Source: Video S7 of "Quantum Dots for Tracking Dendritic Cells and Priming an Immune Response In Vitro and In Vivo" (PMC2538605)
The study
The authors use fluorescent quantum dots (QDs) to image mouse dendritic cells, in culture and in lymph nodes, and to deliver antigen. In culture, they follow QD-containing vesicles inside the cells and test cytoskeletal inhibitors.

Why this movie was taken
It is one of three inhibitor movies on vesicle motion (the others use cytochalasin D and nocodazole). Dendritic cells grown from mouse bone marrow were first given QDs for 30 min at 37°C, then treated with 200 nM calyculin A during imaging. Red is QD fluorescence, marking vesicles that contain QDs; cell outlines, actin and microtubules are not labelled. Single panel, two-photon microscopy. The printed clock runs from 00:00 to 16:40, probably min:s. No scale bar is visible in the two frames seen; the methods give 12 pixels/µm for vesicle imaging, but the file may have been rescaled. It is not stated whether the drug is already present in the first frame.

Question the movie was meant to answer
How do QD-containing vesicles behave in dendritic cells exposed to calyculin A?

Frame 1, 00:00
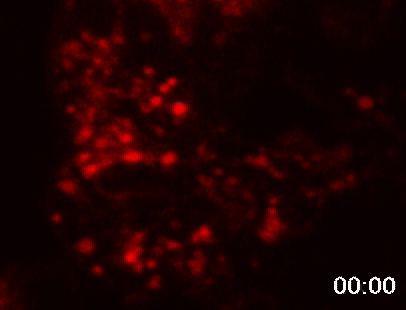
These are bone marrow-derived dendritic cells that have taken up quantum dots into membrane-bound vesicles. Dendritic cells sample their surroundings by macropinocytosis and receptor-mediated endocytosis. In other cells, the new endosomes move through the peripheral actin, then travel along microtubules on dynein and kinesin, fusing and maturing into late endosomes and lysosomes, where antigen is processed.

Calyculin A blocks the phosphatases PP1 and PP2A. Myosin light chain phosphatase contains PP1, so the drug should keep myosin II phosphorylated and make the actomyosin cortex contract. The movie therefore asks whether excess contraction, rather than loss of actin or microtubules, changes vesicle traffic. PP1 and PP2A also act on motors, intermediate filaments and fusion machinery, so any effect need not come from myosin alone.

At the start, the cargo is already internalised and spread among many separate compartments. Small single vesicles lie beside larger, brighter ones and clumps, which could be fused endosomes or neighbours too close to resolve. Vesicles line one side of a dark oval that excludes quantum dots, probably a nucleus or large vacuole. The wide scatter suggests cells that are still spread, with no gathering into one central mass, but cell borders are unlabelled and one frame cannot show motion.

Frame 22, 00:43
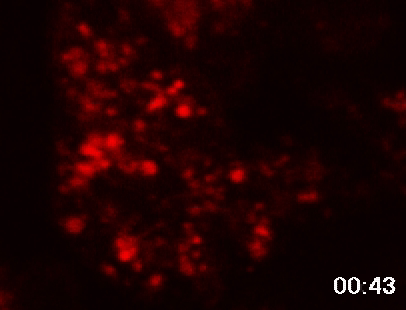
The dendritic cells are still moving their quantum dot vesicles, and some of the cargo is being gathered together. Beside the dark oval, a string of separate vesicles packs into one dense mass between about 00:08 and 00:37, then appears by 00:43 as a lumpier cluster with distinct parts. That looks more like tethering or crowding than complete fusion. A vesicle at the end of the string creeps toward this cluster, probably pulled by motors or carried with the cytoplasm.

Vesicles on the opposite flank shift inward as a group, as a retracting, contracting cell region might move them, while the isolated distant vesicle moves outward and stretches briefly. Contraction is therefore not uniform, and that vesicle may belong to another process or cell. Other neighbours keep their arrangement.

The faint rim beneath the oval fades by about 00:29. This slightly favours a vacuole that shrank or deformed, though a focus shift could do the same. None of this can yet be attributed to calyculin A.

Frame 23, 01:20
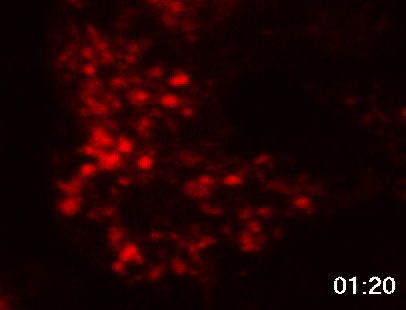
The dendritic cells are still rearranging their vesicles, and the dense mass beside the dark oval is more open than before rather than coalesced. By 01:20 it shows several distinct compartments with a trailing chain, which supports the earlier reading of tethering or crowding over fusion. A large vesicle now lies at the foot of this chain and may be the one seen lower on the flank at 00:43.

Nothing was recorded between 00:43 and 01:20, and in that time the pattern changed too much for most compartments to be matched one by one. That turnover is itself informative: within about half a minute, untethered endosomes have been redistributed by motors, moved with the cytoplasm or left the plane. Small vesicles now form a patch on the opposite flank, and the neighbouring region across the gap shows only faint spots. Directions of movement, and so any inward contraction, cannot be read from these two moments.

The oval persists with vesicles around it, so the earlier suggestion of a shrinking vacuole is weakened; a nucleus remains plausible.

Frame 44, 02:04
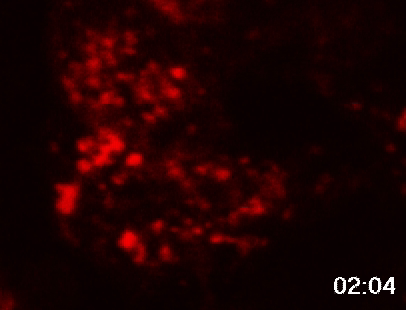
The main dendritic cell region seems to be drawing inward. A vesicle at its tapering far end moves steadily back toward the dark oval, while vesicles along the lower flank shift up toward it, narrowing the oval. Neighbours above the oval move the same way as the lower flank by a smaller amount, so part of this is shared displacement; vesicles across the dark gap do not follow, which argues against simple stage drift. Ordinary retraction of a process or dynein-driven transport would explain it, and nothing yet shows that calyculin A is present.

Traffic continues alongside this. Two large vesicles at the outer flank press together by about 01:39 and stay joined as a block without rounding up, suggesting docking or incomplete fusion. A lobed cluster below the oval condenses into one large compartment with a trailing chain. Short linear strings of vesicles also appear along the lower flank, probably following microtubules, though these are unlabelled. The upper cluster remains separate compartments, so there is no general collapse.

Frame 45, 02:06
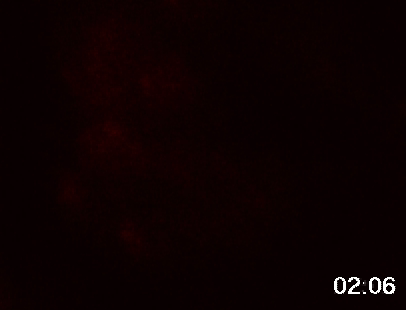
The dendritic cells probably still hold their quantum dot vesicles, although nearly all the signal disappears within 2 s. Dim, blurred patches remain close to where the upper group, the central cluster, the outer-flank block and the large lower vesicle were, so the cells have not visibly dispersed or collapsed. Exocytosis, or quenching as vesicles acidify, should not strike every compartment in separate cell regions at once, and quantum dots resist bleaching. Calyculin-driven contraction usually takes minutes in other cells and would gather vesicles rather than dim them all together. Dimming plus blur best fits a sudden focus shift, since two-photon excitation is confined to a thin plane, though a drop in excitation could contribute.

Adding the drug could have disturbed the focus here, but that is a guess. If so, the earlier inward movements would be untreated baseline traffic. Recovery of the same vesicle pattern would support a focus shift.

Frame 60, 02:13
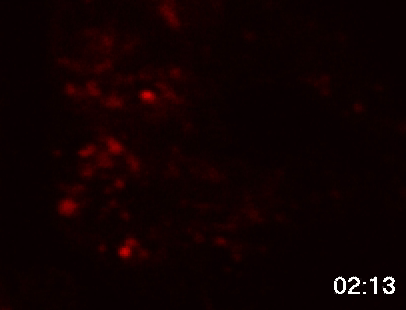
The dendritic cells have kept their quantum dot cargo through the blackout. By 02:09 the upper group, central cluster, outer-flank compartment and lower vesicles are back near their earlier dim patches, although only about a third of the lost signal has returned. The same pattern reappearing within about 3 s rules out exocytosis or loss of the dots and supports a focus disturbance that has not yet settled.

A "Calyculin A" caption appears at 02:09, so the drug was probably added around the blackout. The study's nocodazole movie goes dark in the same way just before its own drug caption, which supports this. The earlier inward movements are therefore best read as untreated traffic and cell movement.

From 02:09 to 02:13, vesicles on both sides of the dark gap shift the same way as a block while keeping their spacing, so this is mostly sample displacement rather than contraction. Fainter lower-flank vesicles dim again as the focus wavers. The central cluster remains separate compartments with no inward collapse, as expected if the drug has had only seconds to enter and phosphorylated myosin has yet to build up.

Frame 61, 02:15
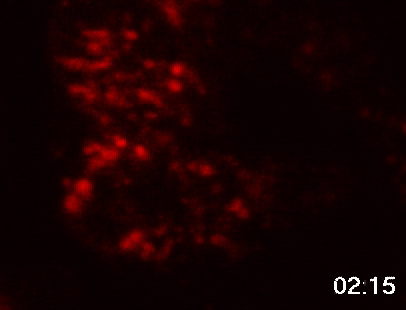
The dendritic cells hold more quantum dot cargo than the 02:13 plane showed, spread through their depth. Within about 2 s, many compartments brighten or appear together in the upper group and along the lower flank. Uptake or vesicle transport could hardly fill so many places at once, so the focal plane has probably returned to a vesicle-rich level of the cytoplasm. The overall signal stays lower than before the blackout, so this is probably not exactly the earlier plane, and comparisons across the drug addition should allow for that.

Small vesicles that lay across the dark oval at 02:13 fade, leaving a clearer space ringed by vesicles. This suits a solid body such as a nucleus with vesicles above or below it, though a large vacuole would look similar. At the outer flank, two round compartments now touch without merging, which favours docking over fusion if they are the earlier pair.

The vesicles remain scattered, with no visible contraction that could be attributed to calyculin A.

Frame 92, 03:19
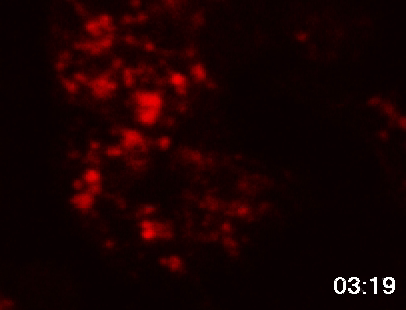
The dendritic cells are now gathering quantum dot vesicles where a narrow gap had separated the upper group from the central cluster. The gap is almost empty until about 02:36. Faint vesicles enter by 02:48, become brighter and closer by 02:58 to 03:09, and form a large two-lobed mass by 03:19. The lobes suggest clustered or docked compartments rather than completed fusion, with some cargo probably rising into the focal plane. Dynein-driven transport or local cortical contraction could bring them together.

The outer-flank pair, touching at 02:15, separates by 02:25 and draws close again by 03:09 beside a smaller vesicle. If these are the same compartments, their earlier contact was reversible tethering rather than fusion.

The central cluster and outer flank shift slightly inward, but a vesicle at the lower margin stays peripheral. About a minute after the caption, this could be early calyculin-driven myosin contraction, yet similar rearrangements preceded it, and there is no general collapse.

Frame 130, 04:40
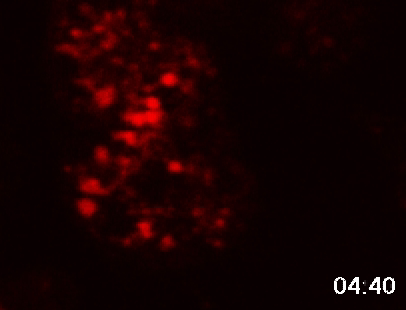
The main dendritic cell region is now drawing together from several sides. Between 03:19 and 04:40, vesicles at the tapering far end pull back toward the dark oval and those at the lower margin move up. The former gap cluster and outer-flank vesicles shift slightly toward the lower margin, so stage drift cannot explain this convergence. Two minutes after the caption, it fits rising myosin tension as calyculin A blocks dephosphorylation. Retraction also preceded the drug, and a changing focal plane could narrow the outline. The neighbouring region's vesicles fade by 04:27, probably by leaving the plane.

Vesicles remain distinct within this shrinking area. The two-lobed mass resolves into at least three compartments by 03:32, then regroups as a round vesicle beside a bar, supporting clustering over fusion. The outer-flank pair stays separate, and from about 04:27 one member trails a thin inward tail, perhaps an endosomal tubule or vesicles on a microtubule. Local traffic has therefore not stopped.

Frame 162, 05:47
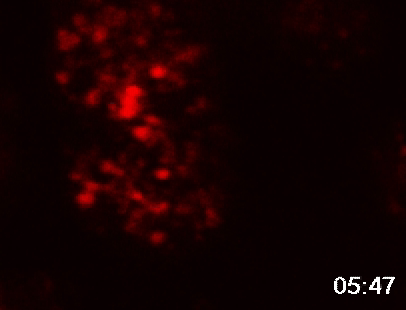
The dendritic cell continues to narrow, but its vesicles are not collapsing toward one centre. The central cluster, the bright vesicle beside the oval and the lower-margin vesicle all shift toward the outer flank, whose own vesicles move mainly upward. Meanwhile the cluster and the oval-side vesicle draw apart. This uneven deformation is more than stage drift and would suit patchy myosin contraction about three and a half minutes after the caption, although similar retraction preceded the drug.

The inward tail is part of a thin arc along the oval that already reaches the central cluster by about 04:46 and is sharp until about 05:05. From about 05:15 a second strand grows from the outer-flank vesicles, and by 05:28 it crosses the lower part of the cell to its far side, persisting until about 05:43 and breaking into separate spots by 05:47. These are probably tubular endosomes or vesicles lined up on microtubules; mouse bone marrow dendritic cells do form endosomal tubules, whose scission needs microtubules and kinesin-1 (PMC7156633). The strand crosses the oval's lower part, so the plane may be passing above or below a nucleus, or the nucleus has shifted.

The cluster changes from stacked bars to a brief ring, then a compact lobed mass, so its compartments are still rearranging and traffic has not stopped.

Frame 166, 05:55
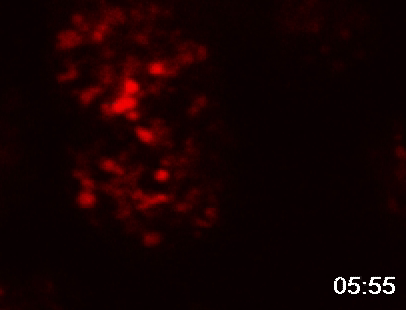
The dendritic cell is still trafficking individual vesicles, nearly four minutes after the calyculin A caption. A small vesicle beside the bright compartment just below the central cluster appears to cross to the cluster in about 6 s, stretching into a faint arc at 05:51 and meeting the cluster's lower edge by 05:53. The bright round vesicle farther down and the one at the lower outer flank barely move, so neither stage drift nor whole-cell contraction explains this. Transport by a microtubule motor is more likely, though a tubule pulling back or local cytoplasmic flow could look similar.

The central cluster loosens into a round vesicle, an oblique bar and side lobes, again favouring tethered compartments over completed fusion. The bright compartment below it elongates toward the cluster, perhaps under motor or membrane tension. Along the lower part of the cell, separate spots realign into a forked strand. The cell's overall vesicle field does not visibly narrow further, so any contraction is slow or intermittent.

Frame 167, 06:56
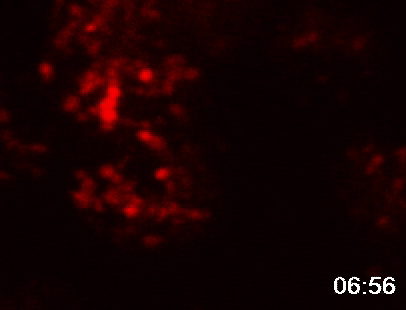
After a one-minute break in the recording, the dendritic cell's vesicle field has changed too much for most compartments to be followed, but its brightest landmarks can probably still be matched. The central cluster and the bright vesicle above it now lie nearer the outer flank, while the oval-side vesicle, the compartment below the cluster and the lower-margin vesicle are almost where they were. If the matches are right, the cell has deformed unevenly rather than simply drifted. Patchy myosin contraction nearly five minutes after the caption would fit, although migration of the upper region is equally possible.

The cluster's round vesicle and oblique bar are replaced by a single upright column. Its knobbly outline still favours packed compartments over completed fusion. The compartment below stays elongated although the cluster lies farther away, which weakens my suggestion that it was being drawn toward the cluster. Along the lower flank, spots beside a bright vesicle lie where the forked strand was, so local rearrangement continues.

Vesicles are now visible beyond the outer flank and across the dark gap, probably in neighbouring cells or processes that came into the plane, so a changed focal plane explains part of the difference. There is still no collapse toward one centre.

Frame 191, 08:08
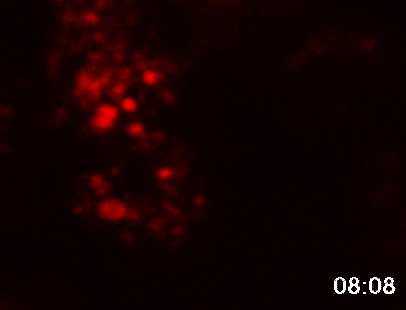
The dendritic cell is sorting its quantum dot cargo into fewer, rounder compartments, about six minutes after the calyculin A caption. A round vesicle becomes distinct at the top of the central column by 07:08, then separates gradually and moves toward the compartment below. The rest of the column condenses into a two-lobed body. The elongated compartment below leaves most of its dim tail by 08:08, and its bright end shifts toward the cluster. These opposing movements suggest motor-driven transport or local tension rather than drift; the clean separation again favours tethered vesicles over a fused column.

On the lower flank, scattered spots give way from about 07:20 to one large, smooth, round compartment. Its even signal makes fusion more plausible here than in the lobed clusters, although a large vesicle entering the plane would look similar.

Vesicles at the outer flank and in neighbouring regions fade, suggesting a changing focal plane that would exaggerate any narrowing. The oval-side vesicle barely moves, so there is still no general collapse attributable to myosin.

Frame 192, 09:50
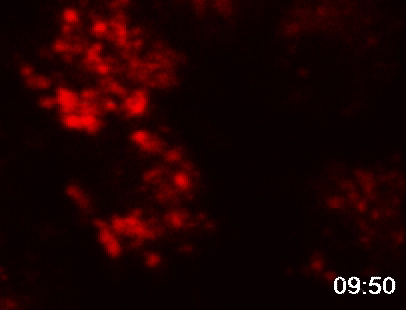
The dendritic cells' vesicle field looks wider rather than contracted, more than seven and a half minutes after the calyculin A caption, but the recording had stopped for 102 s and the picture has changed as a whole. The quantum dot signal is suddenly about half as bright again, images now come 3 s apart instead of about 2, and vesicles appear together in the upper group, beyond the outer flank and in the neighbouring region. The focal plane or imaging conditions were therefore probably reset, and the widening says little about relaxation of the cells. It also shows that the late narrowing was at least partly a plane effect and is weak evidence for myosin contraction.

Individual vesicles cannot be matched across this break. In the new plane the cargo lies in lumpy clusters and short bars rather than the rounder compartments of 08:08, so my suggestion of sorting into fewer, rounder compartments finds no support here, though it is not refuted either. The dark space is larger and ringed by cargo, consistent with a plane through a nucleus or vacuole, and nothing has gathered into one central mass.

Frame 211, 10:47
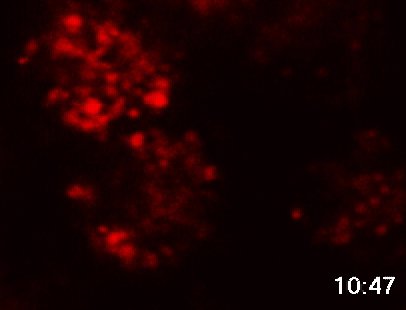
The dendritic cell is still moving its quantum dot cargo more than eight minutes after the calyculin A caption, but its vesicles have become less mobile. Over about 6 s they shift roughly a quarter less relative to their neighbours than before the caption. Tighter actomyosin or altered motor phosphorylation could cause this, although the changed plane and imaging may contribute.

Different regions behave differently. The bright vesicle at the right of the upper group moves outward. A strand appears between it and the central cluster by 10:29, leaving a separate small vesicle by 10:47; this was probably a tubule or vesicles aligned on a microtubule. The cluster opens into a round compartment partly ringed by an arc, again favouring tethering over fusion. Beside the dark space, larger spots give way to fine, faint ones, and on the lower flank the bar and irregular cluster draw into a smaller, lobed group. Some of this fading is probably loss of focus.

Across the gap, a lone vesicle appears by 10:29 and travels along the neighbouring region's edge. Local gathering beside outward movement argues against uniform myosin-driven collapse or a complete transport block.

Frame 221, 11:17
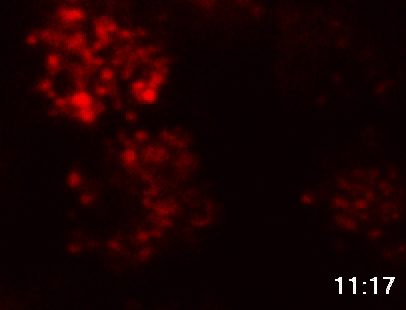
The upper and lower parts of what I have called one dendritic cell are drawing slightly apart, about nine minutes after the calyculin A caption. The central cluster edges into the upper group while the vesicle just below the gap moves away, opposite motions that drift cannot explain. Contraction within each part would fit, but they may be two adjacent cells, so earlier shear between them is weak evidence for contraction within one cell.

In the upper group, the outward movement of the right-hand vesicle reverses, and it resolves into touching compartments. The arc closes against the central cluster's round compartment by 11:02, leaving two lobes that suggest packing rather than completed fusion.

The lower-flank group breaks into spots and fades as a chain brightens beside the dark space; rearrangement and focus shift probably both contribute. Across the gap, the lone vesicle moves toward its neighbours, mostly after 11:02, probably by motor transport or edge retraction. Local gathering continues without central collapse.

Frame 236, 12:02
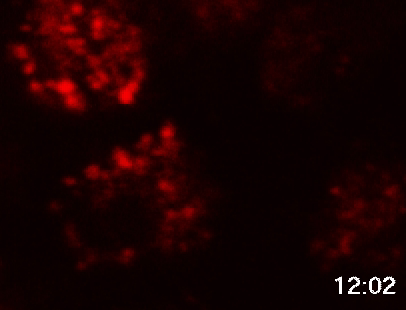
The two parts of the main vesicle field are pulling apart, and now look like two adjacent dendritic cells rather than the single cell I assumed. The upper group shifts away with its overall arrangement mostly kept, while the lower body's uppermost vesicles do not follow. The small vesicle between them fades by 11:32, leaving a clear gap. Earlier shear between these regions was therefore probably relative cell movement.

Each body looks rounder, with the lower one's vesicles partly ringing a dark space that suits a nucleus. Across the wide gap, the lone vesicle moves steadily inward to its neighbours, smoothing that cell's edge. Nearly ten minutes after the caption, retraction and rounding would fit myosin contraction under calyculin A, although migration and a changing focal plane remain alternatives.

Cargo still rearranges locally: the right-hand compartments form a V and then an oblique bar, while the central cluster compacts by 11:41 and resolves into two lobes by 11:53, favouring packing over fusion.

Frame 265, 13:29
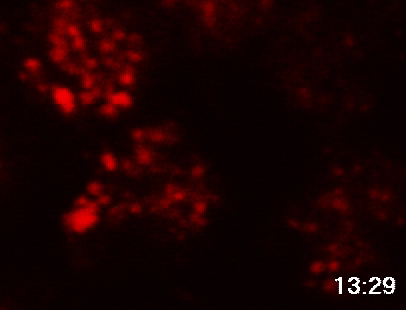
The lower dendritic cell is concentrating quantum dot cargo at its outer flank, more than eleven minutes after the calyculin A caption. A faint elongated compartment there brightens by 12:32, shifts outward as an irregular cluster by 12:47, then edges back inward as it grows into a large, bright, lumpy mass with small vesicles against it by 13:29. Motor transport or local contraction could pack vesicles there, though cargo entering the focal plane probably adds brightness.

The vesicles along this cell's lower rim fade by about 12:47, and the dark space loses its ring. Retraction of that margin under myosin tension would fit, as would a plane change. The upper cell's outermost vesicle moves inward, while its bright compartments rearrange but stay lobed.

Across the wide gap, the neighbouring cell's vesicles spread out again and new ones appear near its base, so the retraction and edge smoothing I described at 12:02 was not sustained. Gathering remains local and peripheral, without shared central collapse or a transport block.

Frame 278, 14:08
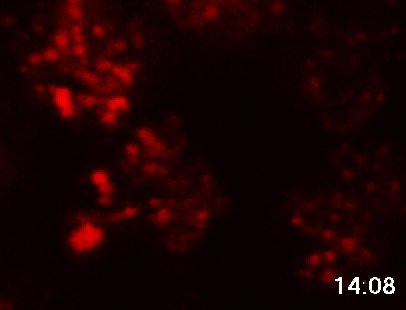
The lower dendritic cell keeps moving and packing quantum dot cargo about twelve minutes after the calyculin A caption, although its vesicles shift about a third less over 6 s, relative to their neighbours, than before the drug. Its large outer-flank mass moves quickly toward the cell's lower side between 13:29 and 13:38, leaving its small satellites, then stays in place and becomes more compact by 14:08. Because it stays bright and coherent as it moves, it is a real cargo cluster rather than just a change of plane; tighter packing or partial fusion could make it compact. A thin strand behind it, perhaps a tubular endosome or vesicles on a microtubule, reaches toward the cell interior.

The bright vesicle above moves toward the satellites as they draw together, and all form a lobed stack by 14:08, again suggesting docking. A small vesicle appears in the gap by about 13:32, close to the upper cell's edge, and then moves steadily toward the lower cell until it lies against that cell's vesicles. It may have come from a small process of either cell or entered the plane there.

Meanwhile the inner vesicles blur and dim, probably through defocus. Opposite local movements continue without central collapse, so calyculin A has slowed transport at most, not blocked it.

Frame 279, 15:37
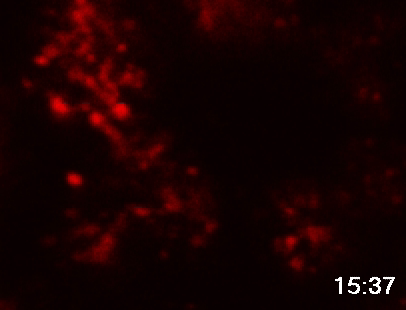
The dendritic cells have redistributed cargo by about thirteen and a half minutes after the calyculin A caption, but an 89 s break in the recording hides how. The lower cell's large, bright outer-flank mass is gone. In its place is a dimmer, irregular cluster lying farther inward, with a streak toward the interior. It could be the same cargo loosened and drawn in, or what remains of it in a different focal plane, since the whole field is dimmer. A loosely packed cluster would explain the change more easily than fused vesicles, but that is a guess. The lobed stack above is also gone, and one compact vesicle lies farther out, possibly a former member.

A strand now runs from a bright vesicle at the upper cell's lower edge across the former gap to the lower body. It could be a tubular endosome, vesicles on a microtubule, or a process overlapping the neighbour, so my two-cell reading is less certain.

Across the wide gap, the neighbouring cell's basal vesicles now lie nearer this body. Approach of the two cells by migration or process extension would fit, but individual vesicles cannot be matched. There is still no central collapse.

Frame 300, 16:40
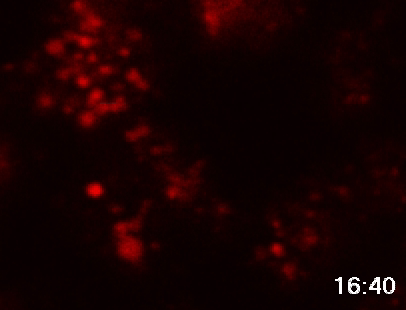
The lower dendritic cell is drawing its outer flank inward, about fourteen and a half minutes after the calyculin A caption. Its lone bright vesicle and the outer-flank cluster move steadily toward the interior, and the cluster gathers into a rounded mass with a forked tail. Vesicles in the neighbouring cell shift the opposite way, so drift cannot explain this. Myosin-driven retraction would fit, but so would migration or dynein transport.

Individual cargo also keeps moving. A small vesicle behind the cluster travels inward and reaches the cell's inner group by about 16:19. From the upper cell, a bright vesicle appears to follow the strand away, separates as a short bar by 15:58, then pivots and shows two lobes, like a tethered pair. The strand is gone, so it was a transient tubule or vesicle chain rather than a stable process.

The movie ends with scattered vesicles that still move, but about a third less over 6 s, relative to their neighbours, than before the caption. That suits gradual damping of motion, perhaps by a stiffer actomyosin network, without central collapse or a complete transport block. Without an untreated cell filmed for as long and in the same plane, the drug's share of this slowing stays unresolved.

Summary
Dendritic cells internalise quantum dots into endocytic vesicles. In other cells, such cargo crosses peripheral actin, then travels on microtubules while endosomes mature. Calyculin A inhibits PP1 and PP2A, which should keep myosin II phosphorylated and raise cortical tension, among other effects.

At 00:00, vesicles are scattered across several cell regions. They move, cluster and partly retract before the "Calyculin A" caption at 02:09, which follows a blackout from 02:06, probably a focus disturbance from adding the drug; the nocodazole movie has the same blackout. From 03:19 to 05:55, the main vesicle field narrows, partly through changing focus, and long strands cross the cell (04:46–05:43). The record has breaks (00:43–01:20, 05:55–06:56, 08:08–09:50, 14:08–15:37), and the apparent widening at 09:50 follows the longest of them, with a change in brightness and frame rate. By 11:17–12:02, the field separates into two bodies, probably adjacent cells. The lower body packs cargo at its outer flank (12:32–14:08); after the last break a dimmer cluster there moves inward until 16:40. Vesicles remain separate and mobile to the end, but move less than at the start.

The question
The movie answers partly. After the caption, quantum dot vesicles keep moving, clustering and separating for about fourteen and a half minutes, as in the lone vesicle's journey (10:29–11:38), the shift of the flank mass (13:29–13:38) and the pivoting pair after 15:58. They neither stop nor collapse into one central mass, but they gradually slow. The median displacement over about 6 s, relative to neighbours, is about 3 pixels before the caption, 2.5–2.8 until 05:55, 2.2 from 09:50 and 2.0 at the end, a fall of about a third. Measured the same way, the nocodazole movie falls by slightly more, within a few minutes, and the cytochalasin D movie by roughly a tenth. Slowing had begun before the change of imaging at 09:50, but plane, imaging conditions and time itself could contribute. Inward movements at 03:19–05:55 and 15:37–16:40 could reflect myosin-driven contraction, but similar movements precede the caption. The pre-caption two minutes are the only untreated baseline. Attribution needs an untreated cell filmed as long, a cell outline and evidence of myosin phosphorylation.

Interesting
1. Vesicles often touch and part again, as in the outer-flank pair (02:15–03:09) and the round vesicle leaving the central column (07:08–08:08). This could mean reversible tethering with little fusion; I am moderately sure. Loading two quantum dot colours in sequence and testing whether they mix within single compartments, in fast 3D imaging, would separate docking from fusion.

2. Transient strands link compartments (04:46–05:43, 10:29, 15:37) and then break into spots or vanish. They could be tubular endosomes, which mouse bone marrow dendritic cells form and cut with the help of microtubules and kinesin-1 (PMC7156633), or vesicles lined up on microtubules. I am unsure which. Labelling membrane and microtubules together would distinguish them.

3. Vesicle motion is damped gradually rather than switched off. A stiffer, more contracted actomyosin network would fit, as would altered phosphorylation of motors; in insect spermatocytes the same drug speeds chromosome movement instead (PMC1847834), so the outcome may depend on cell and cargo. My confidence that the drug is responsible is low to moderate. Comparing tracks with and without blebbistatin, and with a vehicle-only control in one fixed plane, would test it.

